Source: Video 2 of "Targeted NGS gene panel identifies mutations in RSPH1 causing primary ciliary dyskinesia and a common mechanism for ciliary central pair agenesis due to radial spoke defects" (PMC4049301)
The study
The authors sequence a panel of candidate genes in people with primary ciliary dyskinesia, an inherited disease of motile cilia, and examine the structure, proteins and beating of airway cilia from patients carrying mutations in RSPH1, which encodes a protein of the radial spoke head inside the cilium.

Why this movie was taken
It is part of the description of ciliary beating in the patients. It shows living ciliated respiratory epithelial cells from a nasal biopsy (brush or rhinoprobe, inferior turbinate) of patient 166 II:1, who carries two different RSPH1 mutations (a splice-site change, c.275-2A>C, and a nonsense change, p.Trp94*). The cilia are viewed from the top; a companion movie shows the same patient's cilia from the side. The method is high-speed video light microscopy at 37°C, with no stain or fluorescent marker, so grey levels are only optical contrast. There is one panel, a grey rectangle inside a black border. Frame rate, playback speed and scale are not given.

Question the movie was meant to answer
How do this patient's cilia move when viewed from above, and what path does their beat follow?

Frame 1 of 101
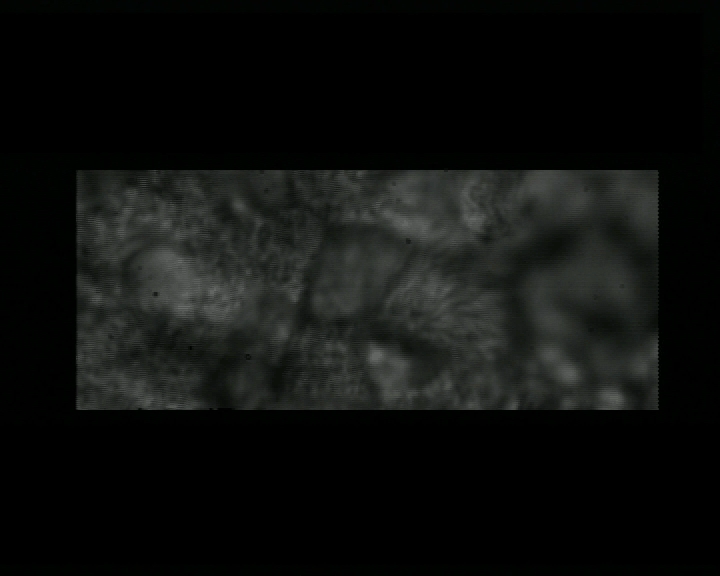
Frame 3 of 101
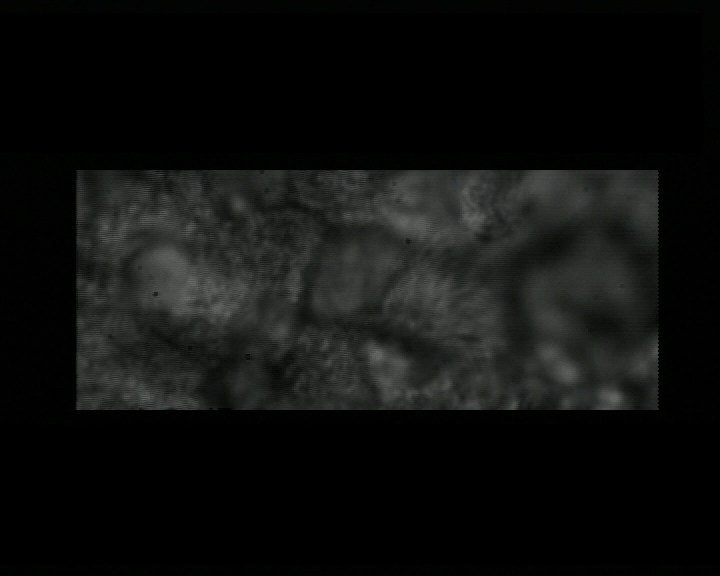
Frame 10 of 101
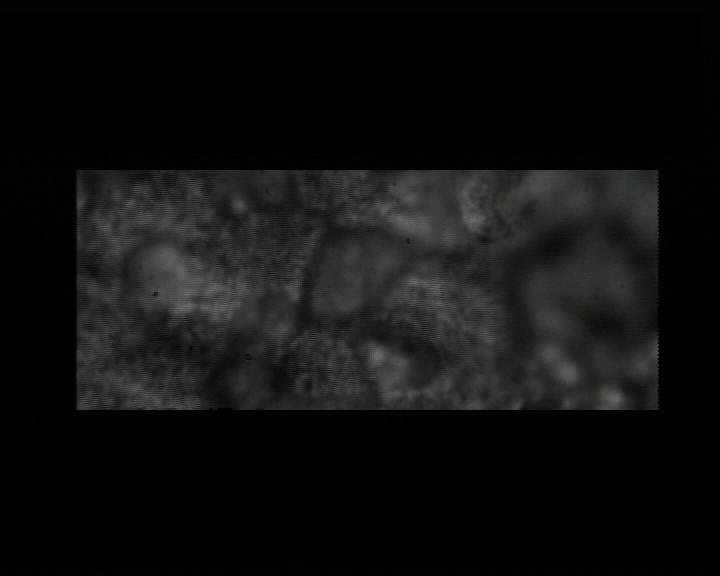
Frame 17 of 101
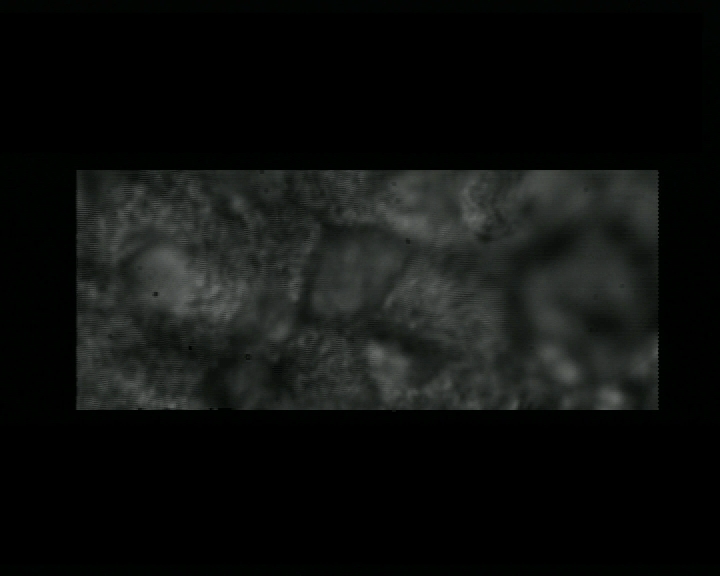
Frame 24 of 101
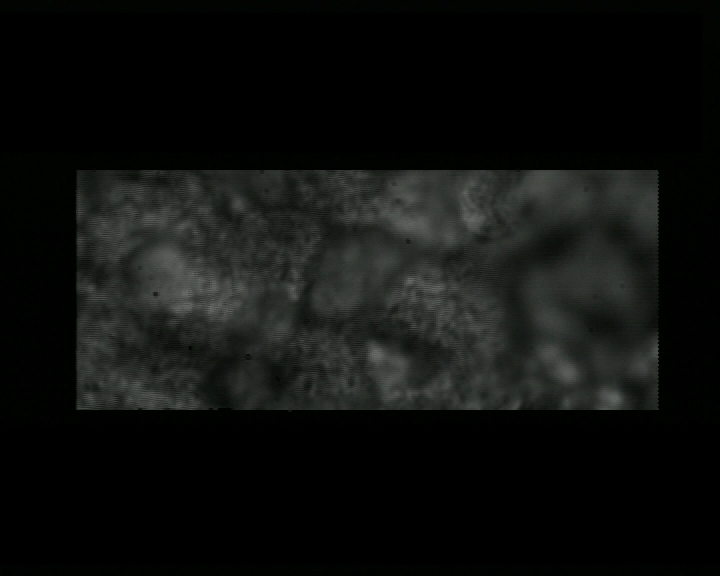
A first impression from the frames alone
Adjacent multiciliated cells appear to beat at several-fold different rates. Frames: the tuft needs 15 frames per cycle, whereas other ciliated patches look most alike about three to five frames apart, throughout the recording. All share one temperature, genotype and field, so these factors alone do not explain the difference. Inference: either spoke-head loss affects cells unevenly (residual transcript, variable central-pair loss), or the tuft's cell is damaged, older or mechanically loaded. Neighbours at different frequencies cannot hold a fixed phase, which would weaken clearance.

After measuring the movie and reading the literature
One slow ciliated tuft among faster neighbours
In one film of nasal lining from one patient with faulty cilia, one tuft appears to beat three to five times slower than all seven ciliated patches measured around it; the film cannot say why, and healthy nasal lining is already known to contain both slow and fast strips.

Airway lining clears mucus because its multiciliated cells beat in loose coordination. The first reader noticed that one large tuft in this RSPH1 patient looked much slower than its neighbours. In apparent rate it is. What cannot be tested here comes first: the frame rate is not given, no cell carries a marker of RSPH1 or of damage, clearance was not measured, and no control was filmed from above.

The recording is interlaced, each frame mixing two successive images. After separating them, the tuft repeats every 15.1 images, in both halves of the film and far above a shuffled null. It sweeps smoothly from end-on dots to flattened cilia and back. All seven ciliated patches I measured have faster peaks, 0.21 to 0.37 cycles per image, 3.2 to 5.5 times the tuft's rate, and this holds in each half. They are less regular: three of the seven shift rate between halves, and their self-match is weak. The polygonal cell itself is nearly still; the fast beating lies around it.

A strobe effect could make a fast tuft look slow. I think it unlikely, because the tuft's phase wanders by only 0.016 cycle while it would have had to make over ninety beats. But the phase was band-limited and the other patches are noisier, so that comparison is not decisive.

If the same patient's side view, at 0.24 cycles per image, is the reported 11.7 Hz mean, the tuft beats near 3 Hz and the patches at 10-18 Hz. This assumes a shared frame rate.

No similar slow tuft appears in the four other films. The same patient's side view has two rates about 1.4-fold apart, and the control side view is near uniform. Nothing here links the difference to RSPH1.

The paper reports a mean per patient and mixed or circular beating, not the spread. The nearest published result makes it look ordinary: over healthy children and adults, the slowest edge of a brushing averaged 2.3-10.4 Hz and the fastest 7.3-24.3 Hz. Those are edges across people, not adjacent cells. Cell-linked frequency patches are known in zebrafish.

So the observation stands for one tuft in one field. The point about phase follows by logic: patches at different rates cannot hold a fixed phase. Uneven spoke loss, damage and poorer clearance all remain untested. General variability, perhaps with one compromised cell, is the likeliest reading. Top-view frequency maps at a known frame rate, in controls and several RSPH1 patients, would decide it.

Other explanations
1. Strobe effect making a fast tuft look slow (0.12): not excluded; sweep and steady phase argue against, with the limits stated. A decisive test needs a higher, known frame rate. 
2. Some fast patches aliased (0.15): consecutive images are uncorrelated there, so true rates may be higher. That would widen the gap if the tuft rate is true. 
3. Fast peaks are harmonics of the tuft's rate or multiple motions per beat (0.08): 6 of 7 ratios to 0.0663 are clearly non-integer (3.2, 3.4, 3.7, 5.3, 5.3, 5.5), but top-left is 4.9, close to 5; that patch is remote from the tuft and has no 0.07 peak. 
4. Uneven spoke-head or central-pair loss as main cause (0.15): 9+0 in only 11% and 22% of sections in two samples, so unevenness is possible; Figure 4 shows RSPH1 markedly reduced in the one cell shown. Not tested per cell. 
5. Damage, age or load of the tuft's cell (0.35, compatible with the best explanation): it lies beside a motionless cell and dark material, nothing more. 
6. Splice, brightness drift, duplicated frames (<0.02): mean intensity steady, no repeated frames, tuft rate equal in both halves.

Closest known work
Nearest: PMC7545929 (opened): healthy nasal brushings at 37°C, 500 frames/s; slowest edge mean 2.3-10.4 Hz and fastest 7.3-24.3 Hz over subjects. Same tissue and a comparable span; differs in comparing whole edges across healthy people, not adjacent regions in one field. 
PMC9940908 (opened): zebrafish nose; uneven beat frequency in stable patches that match single cells better than the rest, limiting synchrony to short range. Same phenomenon; differs in species and genotype. 
PMC11011699 (opened): RSPH4A patients, median 9.3 Hz (7.9-10.9), rotational beat from above; no neighbour comparison in passages read. 
PMC3607980 and PMC10394421 (opened): tools for regional frequency maps. 
PMC7147805 and PMC6467870 (opened): no passage matched my words. PMC3769924, recalled as an RSPH1 paper, was not available. 
Left as new: only the single instance of one slow tuft beside faster patches in one RSPH1 field.

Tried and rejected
The first pass on raw interlaced frames blended two images, damped fast peaks and gave spurious low frequencies in some fast patches; replaced by re-paired fields. I hoped the fields would double time resolution and settle the strobe question; they do not, because the paired fields show one source image. The other movies could not serve as matched controls: unknown frame rates, few cycles, mostly side views. No file metadata.

